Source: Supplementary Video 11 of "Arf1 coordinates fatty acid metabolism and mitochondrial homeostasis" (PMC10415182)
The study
The authors use budding yeast and human cells to ask how Arf1 affects mitochondria and fatty acid metabolism. In yeast they compare normal Arf1 with Arf1-11, a temperature-sensitive mutant form with three amino acid changes (K38T, E132D, L173S), at 23 °C and after a shift to 37 °C.

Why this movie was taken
To test whether the place where Arf1 sits in the cell matters, Arf1-11 without its first 17 residues was fixed to the endoplasmic reticulum (ER) through Sec66 and fused to GFP, in yeast lacking normal ARF1. This movie is at 23 °C; companion movies show 37 °C and ER-anchored normal Arf1. Tom70-mCherry marks mitochondria. After a title card, the frame supplied shows one grey-scale image, presumably the Tom70-mCherry signal; whether GFP is also displayed is unsure. The on-screen key and caption give yellow for fusion and white for fission arrows. Yeast movies were generally taken over 2 min; the frame interval is not given, and no clock or scale bar is visible in the frames supplied.

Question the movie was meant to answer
Do mitochondria in these cells fuse or divide during filming, and if so where and how often?

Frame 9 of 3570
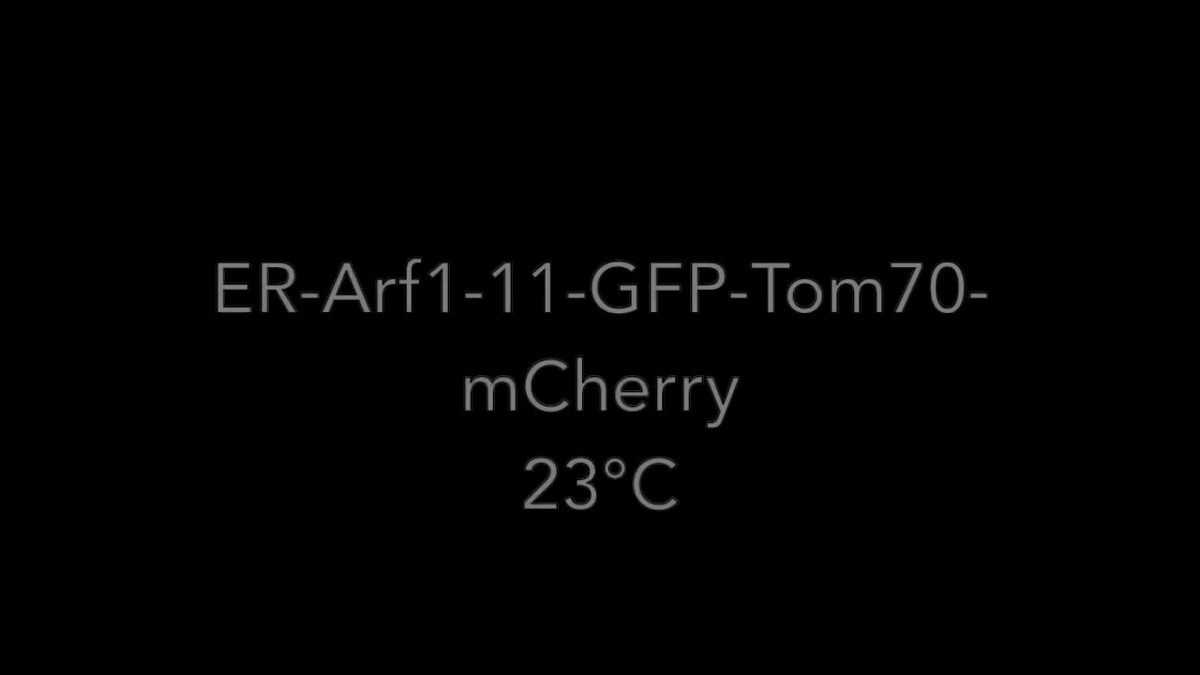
Budding yeast keep their mitochondria as a branched tubular network, mostly just under the plasma membrane, and its shape depends on a balance between joining and cutting. From other work, Fzo1 tethers and fuses the outer membranes, Mgm1 the inner ones, and Ugo1 couples the two steps (PMC3578726), while the dynamin Dnm1, recruited through Fis1 and Mdv1, cuts tubules, often where the ER wraps and narrows them.

Arf1 is a GTP-driven switch best known for recruiting COPI coats at the Golgi. Its myristoylated N-terminal helix normally lets it bind membranes when GTP-loaded and leave after hydrolysis. Here the first 17 residues, which include that helix, are gone, and Sec66 holds Arf1-11 at the ER in cells without normal ARF1. The mutant protein can therefore probably act on mitochondria only from the ER, perhaps where the two organelles touch. At 23 °C, the permissive temperature for this allele, the cells give the baseline for the 37 °C companion movie.

Tom70-mCherry labels the outer membrane, so it can show tubules joining or separating, but it cannot prove that inner membranes or matrix have merged.

This frame shows only the title, naming the strain and 23 °C. No cell is visible yet, so the state of the network, and any fusion or fission, is still unknown.

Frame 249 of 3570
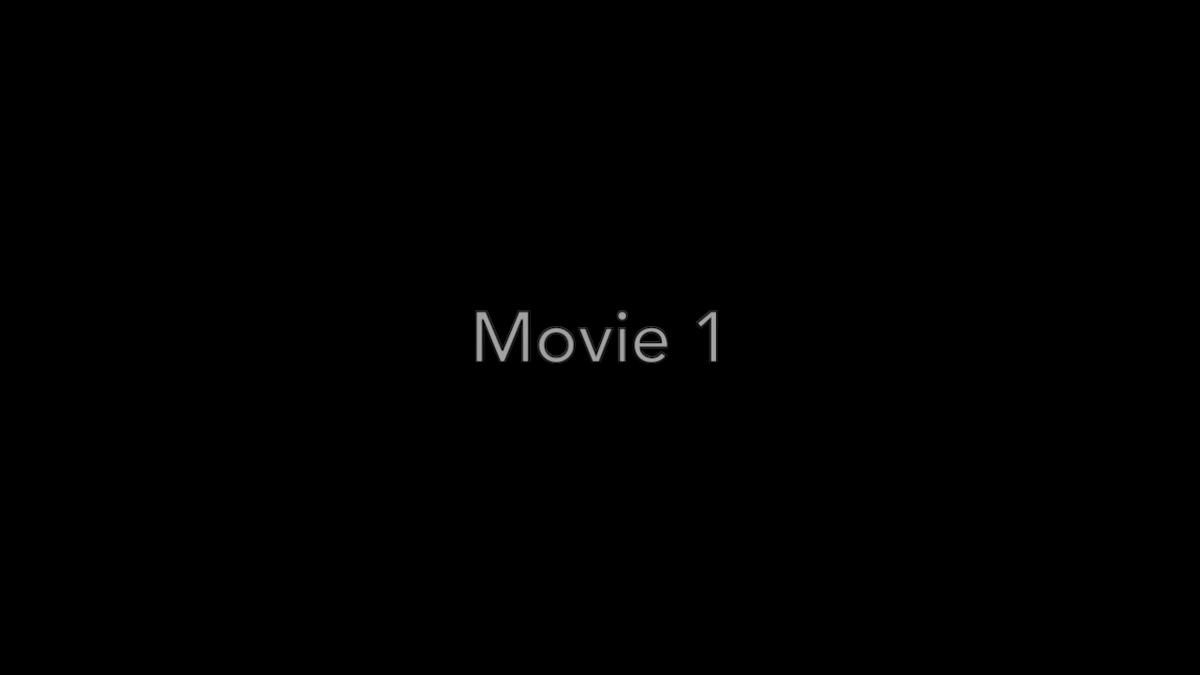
The yeast themselves have not appeared yet: the strain title has given way to a card reading "Movie 1", so nothing can be said about the mitochondrial network or its fusion and fission over this interval.

The numbering suggests that the file joins more than one recording of this ER-anchored Arf1-11 strain at 23 °C, probably of different cells or fields. If so, mitochondria should be followed only within a clip, because a change in network shape across a card would mean different cells, not remodelling. It also helps with the question of how often events occur. In other work on budding yeast, fusion and fission happen on the order of once every few minutes per cell, so a single recording of about 2 min may catch few or none, and several cells are needed to judge whether the two processes are balanced.

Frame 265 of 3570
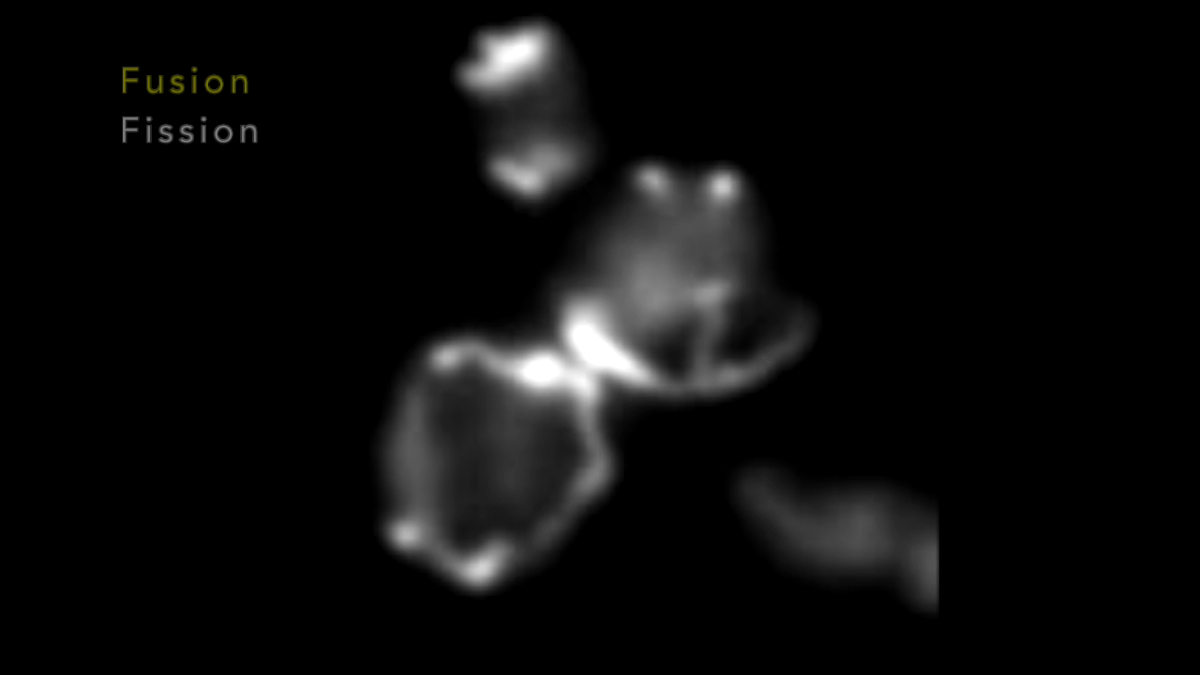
At the start of this clip, the ER-anchored Arf1-11 cells at 23 °C hold much of their mitochondrial membrane in long tubules rather than scattered fragments, so the network has not collapsed into pieces. In the two touching cells, Tom70-mCherry traces tubules around the periphery, almost encircling one cell, while the other has a side branch running inward from its peripheral tubule. The lack of a nuclear envelope ring fits a mitochondrial signal better than ER-bound GFP.

Mitochondria are densest on both sides of the contact between these cells, probably as bundled or overlapping tubules. If the pair is a mother and bud, this could be membrane gathered near the neck, but the frame cannot establish that, or continuity between them. The smaller neighbour has compact masses at opposite ends, so organisation varies between cells.

No fusion or fission is shown yet. The branch junction and tubule ends are places to watch, though a gap may simply be a tubule leaving focus.

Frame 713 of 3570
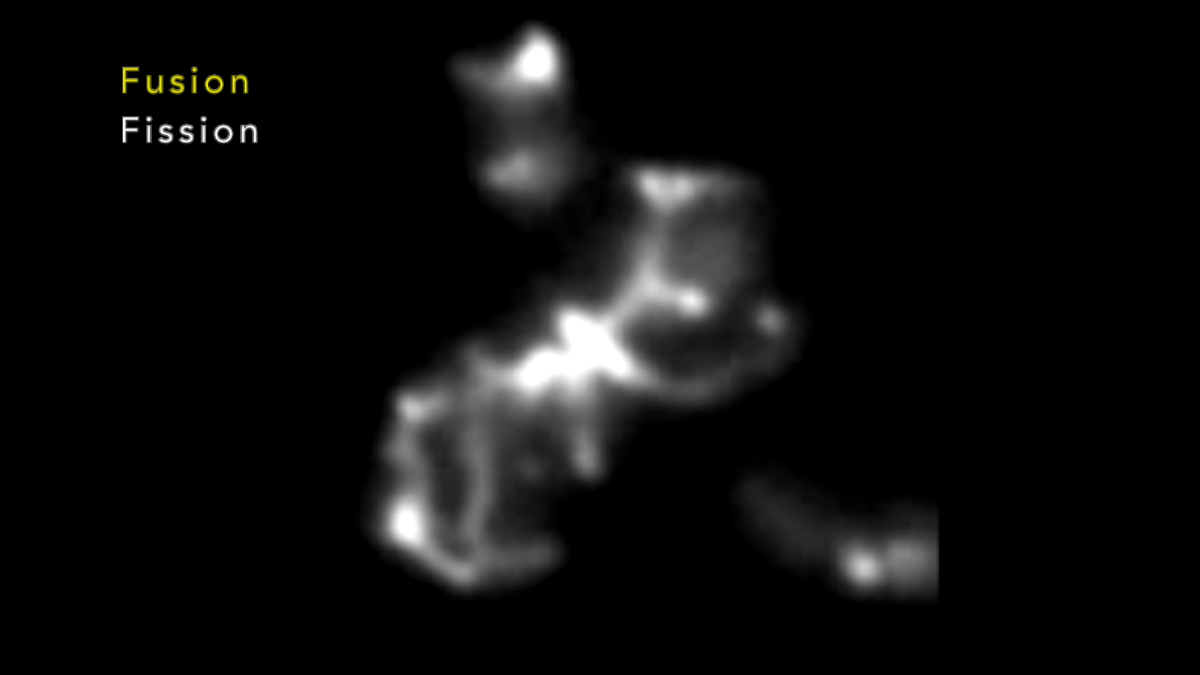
In the lower cell of the touching pair, the peripheral mitochondrial loop comes apart and one of its freed ends fuses at a new place. The loop first opens along one side, leaving a bulbed stub hanging from the mass at the cell contact. The opposite arc then parts near that mass, and the end left on the mass curls inward before reaching across the cell as a free tip, while a short side tip rises from the tubule at the far pole. The tips meet at the authors' fusion arrow, and the span persists afterwards, which favours true joining over a brief crossing. Tip growth probably depends on actin-based movement, with Fzo1 then tethering and merging the outer membranes. Tom70 cannot show whether Mgm1 completed inner fusion.

The two openings in the loop could be Dnm1 cuts, one of which supplies the tip that later fuses, but no fission arrow marks them and tubules leaving focus could look alike. In the upper cell, the inward branch comes free at its inner end, next to a dense spot on an inner tubule; its stub stays upright on the peripheral tubule for a short time and then disappears. This too could be fission, though unmarked. So ER-anchored Arf1-11 at 23 °C permits at least outer-membrane fusion; one event gives no rate.

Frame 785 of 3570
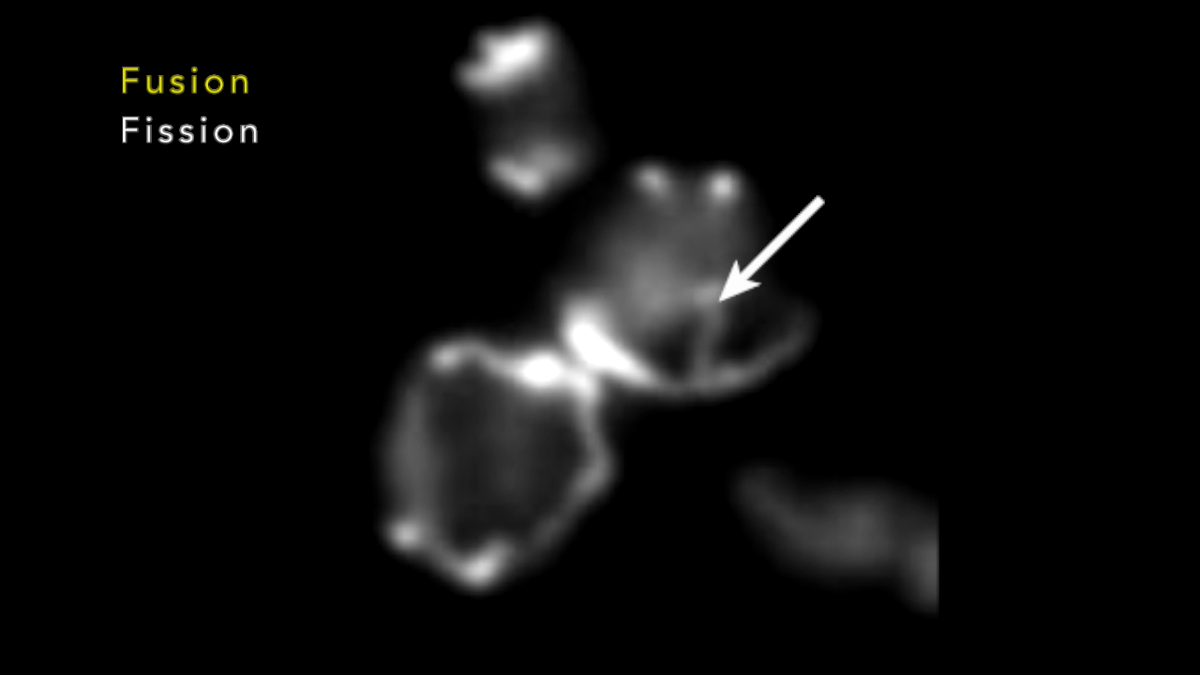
Until the final jump, the lower cell keeps its new bridge, further support for stable outer-membrane fusion, while the short tubule hanging from the mass at the cell contact loses its visible stalk and leaves a small spot. Dnm1 could have severed it, but a tubule turning end-on or leaving focus would look the same. The upper cell's forked tubule, with its bulbed free tip, barely changes.

The closed peripheral loop and the upper cell's inward side branch then return together in one step. Tubules do not rebuild that way across several cells at once; the clip has almost certainly restarted, so this is not new fusion.

The authors now place a fission arrow at the inner end of that side branch, in the upper cell, which is where the branch came free in the first showing. The branch is intact again in this restarted view, so the cut itself still lies ahead here. The mark supports reading that earlier separation as fission. If it holds, these cells both join and cut mitochondria at 23 °C.

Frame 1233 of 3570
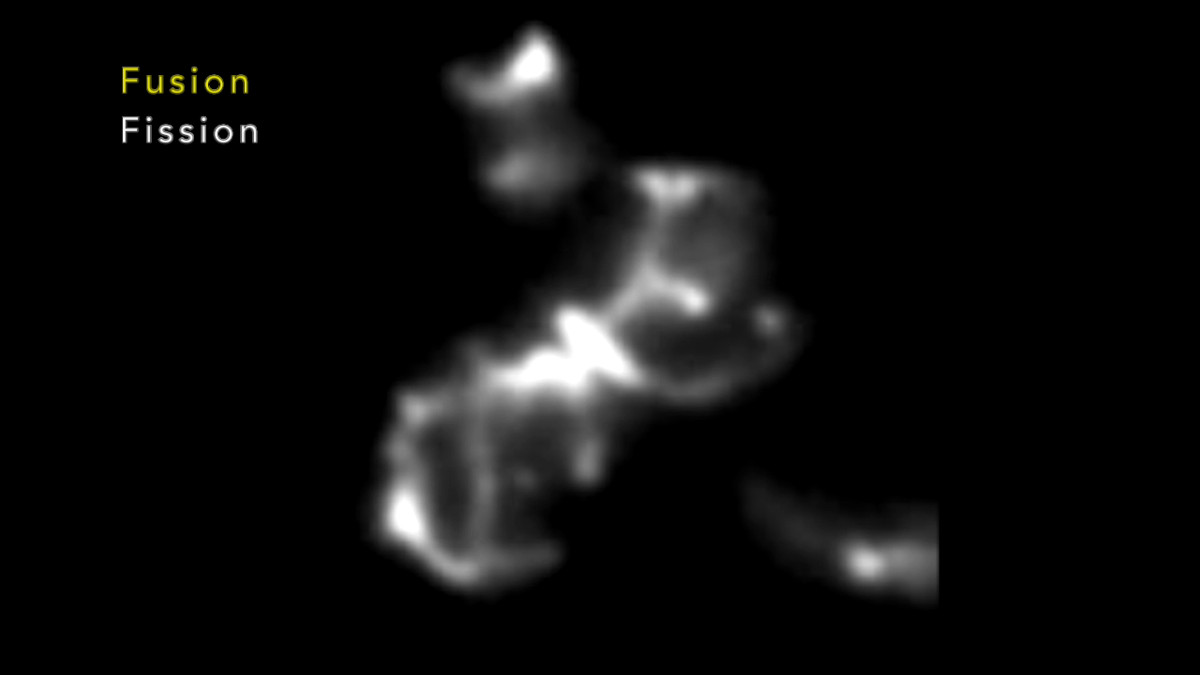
In the upper cell, a mitochondrial tubule divides. The inward branch first connects the peripheral tubule to an inner tubule; at the authors' fission arrow that junction then narrows and opens, leaving a rounded free tip on the inner side. The peripheral remnant stays upright briefly, then disappears, probably because it shortened into its parent tubule or tilted out of focus. The two sides do not rejoin in view, which favours a real cut, probably by Dnm1, though neither Dnm1 nor the ER is visible here.

The break matches the one seen without an arrow in the first showing, and the bulbed tip of the forked tubule is its product.

The lower cell opens its loop, extends a tip and forms the bridge exactly as before, so this is the same fusion replayed and must not be counted twice. This pair therefore shows one marked fusion and one marked fission, in different cells, consistent with both processes working with ER-anchored Arf1-11 at 23 °C.

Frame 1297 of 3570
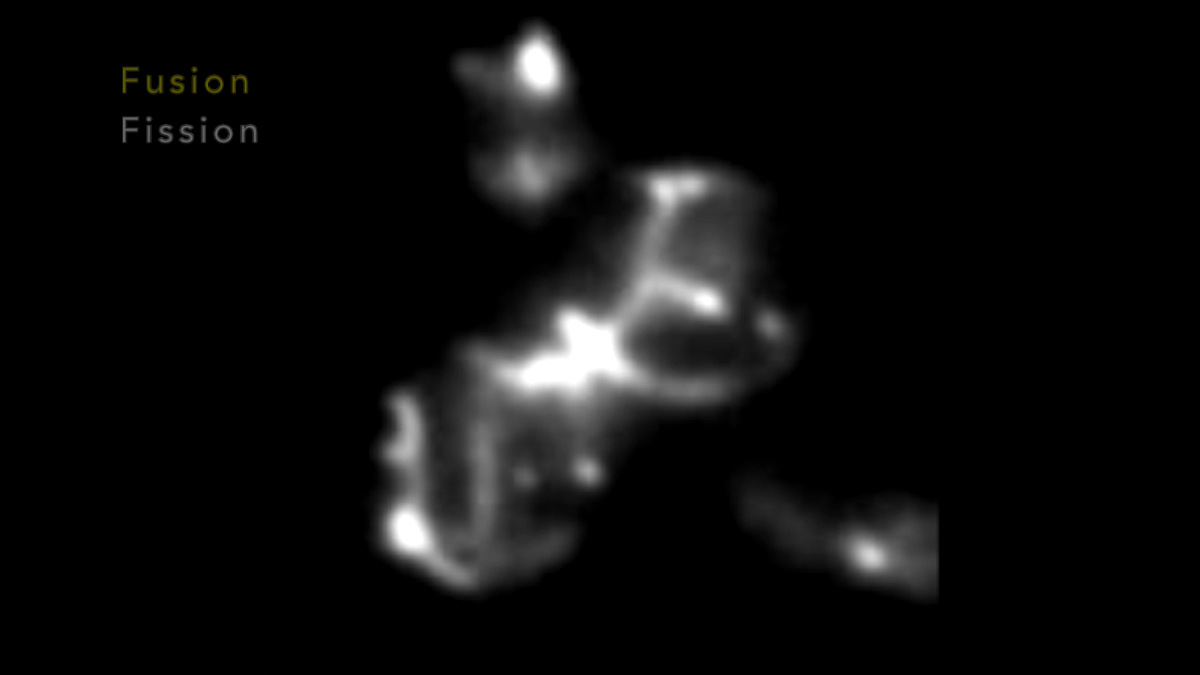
As this clip closes, the ER-anchored Arf1-11 cells keep the products of both marked events. In the lower cell the fused bridge still spans from the mass at the cell contact to the opposite pole. In the upper cell the cut tubule keeps its free, rounded tip, which reaches slightly further out at the end but touches nothing. That lasting separation strengthens the case for real fission.

The lower cell's hanging tubule again loses its visible stalk and leaves a spot, matching the first showing, so this is replay and adds no event. The gap in this cell's arc beside the bridge also widens, as the tubule there ends in a free tip short of the contact mass. It is probably the second gap noted earlier. A Dnm1 cut could explain it, but so could retraction or tilting out of focus, and the authors place no arrow there.

The tally for this pair stays at one marked fusion and one marked fission.

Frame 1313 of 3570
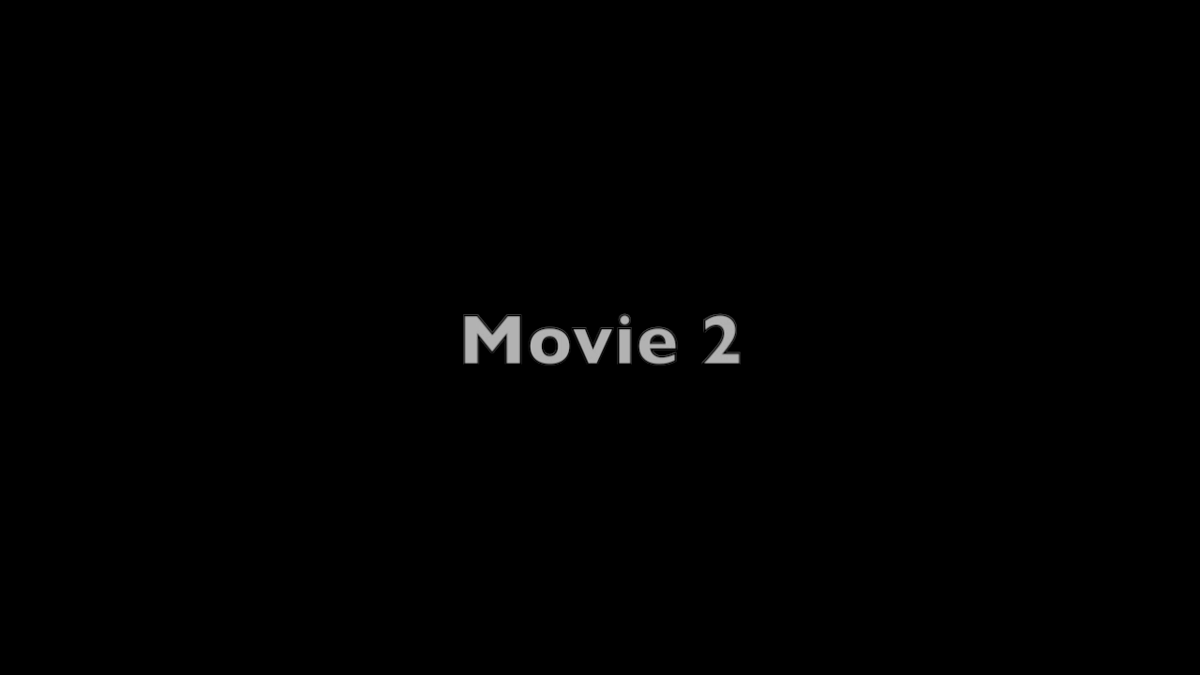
The first set of cells leaves the screen with no further mitochondrial change, and a "Movie 2" card takes their place, so no biology can be read from this interval. The card confirms the earlier guess that the file joins separate recordings of the ER-anchored Arf1-11 strain at 23 °C.

The first recording therefore closes at one marked fusion and one marked fission. That shows both processes can run when Arf1-11 is confined to the ER, but authors usually choose clips because they contain events, so it says little about rate or balance.

The next recording, probably of different cells, serves as a separate test. If its mitochondria are again tubular and both join and divide, the first pair was probably not exceptional. If they only fuse or only divide, chance over a short recording would explain that as readily as a shifted balance. Any repeated showing should again be counted once.

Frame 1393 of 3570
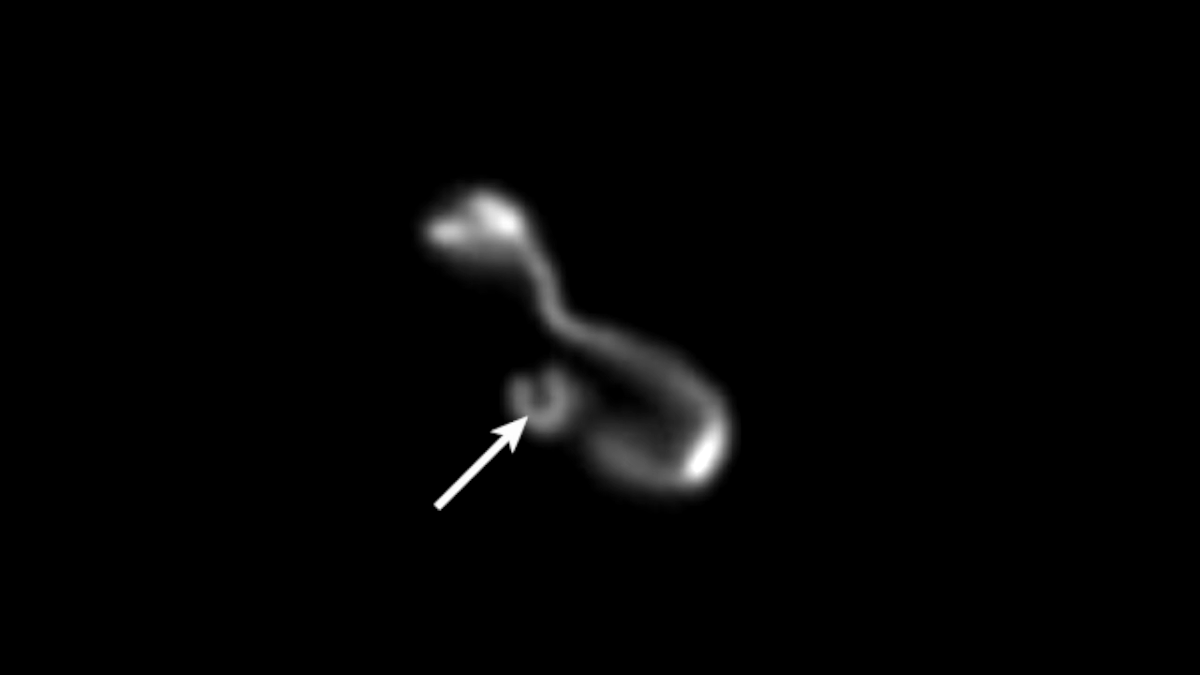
In this second recording, a different ER-anchored Arf1-11 cell, or pair of cells, again keeps most of its mitochondrial membrane tubular at 23 °C. One thin tubule links a compact mass to a long arc that curves around the opposite end, probably following the cell cortex. The layout suggests a mother with a bud: in other work, Myo2 pulls mitochondria along actin cables into the bud while Num1 anchors others in the mother. No cell outline or bud neck is visible, so this remains a guess.

A short, U-shaped mitochondrion lies beside the long tubule, with no clear link to it or to the faint end of the arc. It could be a separate fragment or joined out of focus. The authors' fission arrow points at its bend, which still looks continuous, so no cut has been shown. If Dnm1 severs it there, the two arms should separate and stay apart.

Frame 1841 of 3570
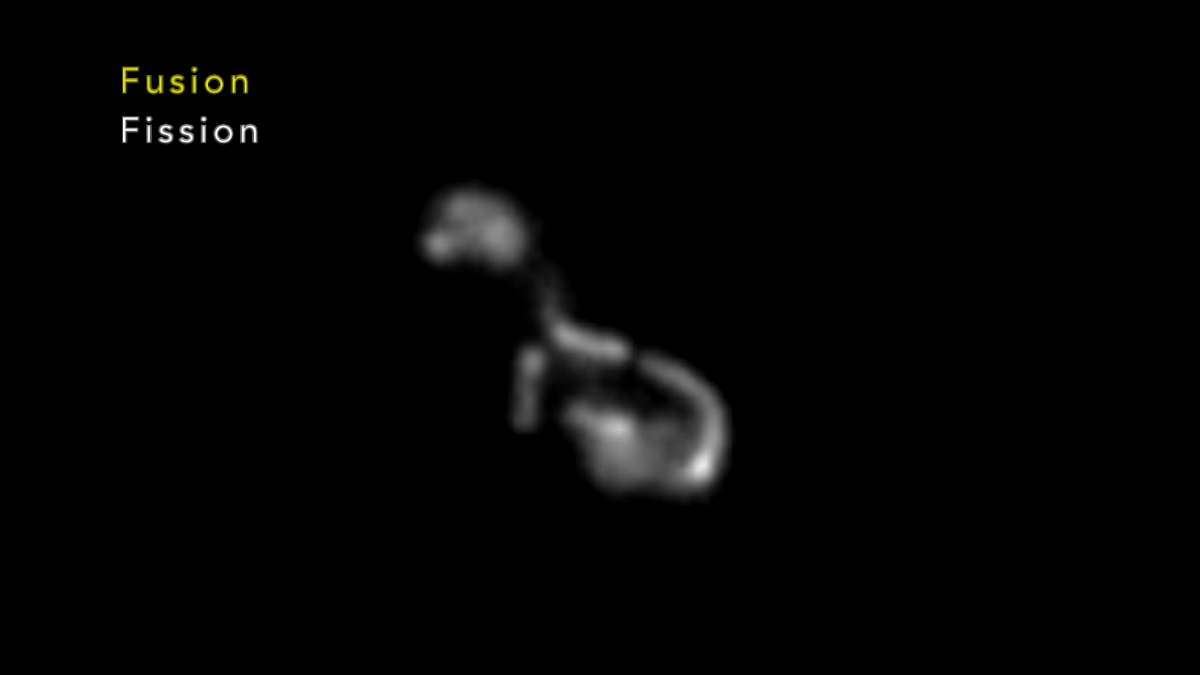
A mitochondrial tubule divides at the authors' fission arrow. The U-shaped piece proves to be the hooked end of the long arc, not a separate fragment: its inner arm becomes visibly continuous with the arc, then the bend opens. The outer arm straightens into a short rod, while the inner arm stays with the arc as a blunt tip. The rod and arc move independently at first, which favours real fission, probably by Dnm1. Later the arm's tip approaches the side of the rod, and the rod bows toward it. Signal partly fills the gap between them, but it stays well below that of an intact tubule and they end apart. A brief touch, or passing at different depths, explains this better than lasting fusion.

Late on, the long tubule narrows along its side and then breaks, leaving two well-defined ends facing each other. With both ends in focus, a second cut is likely, though no arrow marks it yet. The link to the compact mass fades more gradually as the mass blurs, so it may be tilting out of focus or thinning.

The rod's upper end nears the long tubule without clearly joining, so this recording shows one marked fission and no lasting fusion so far.

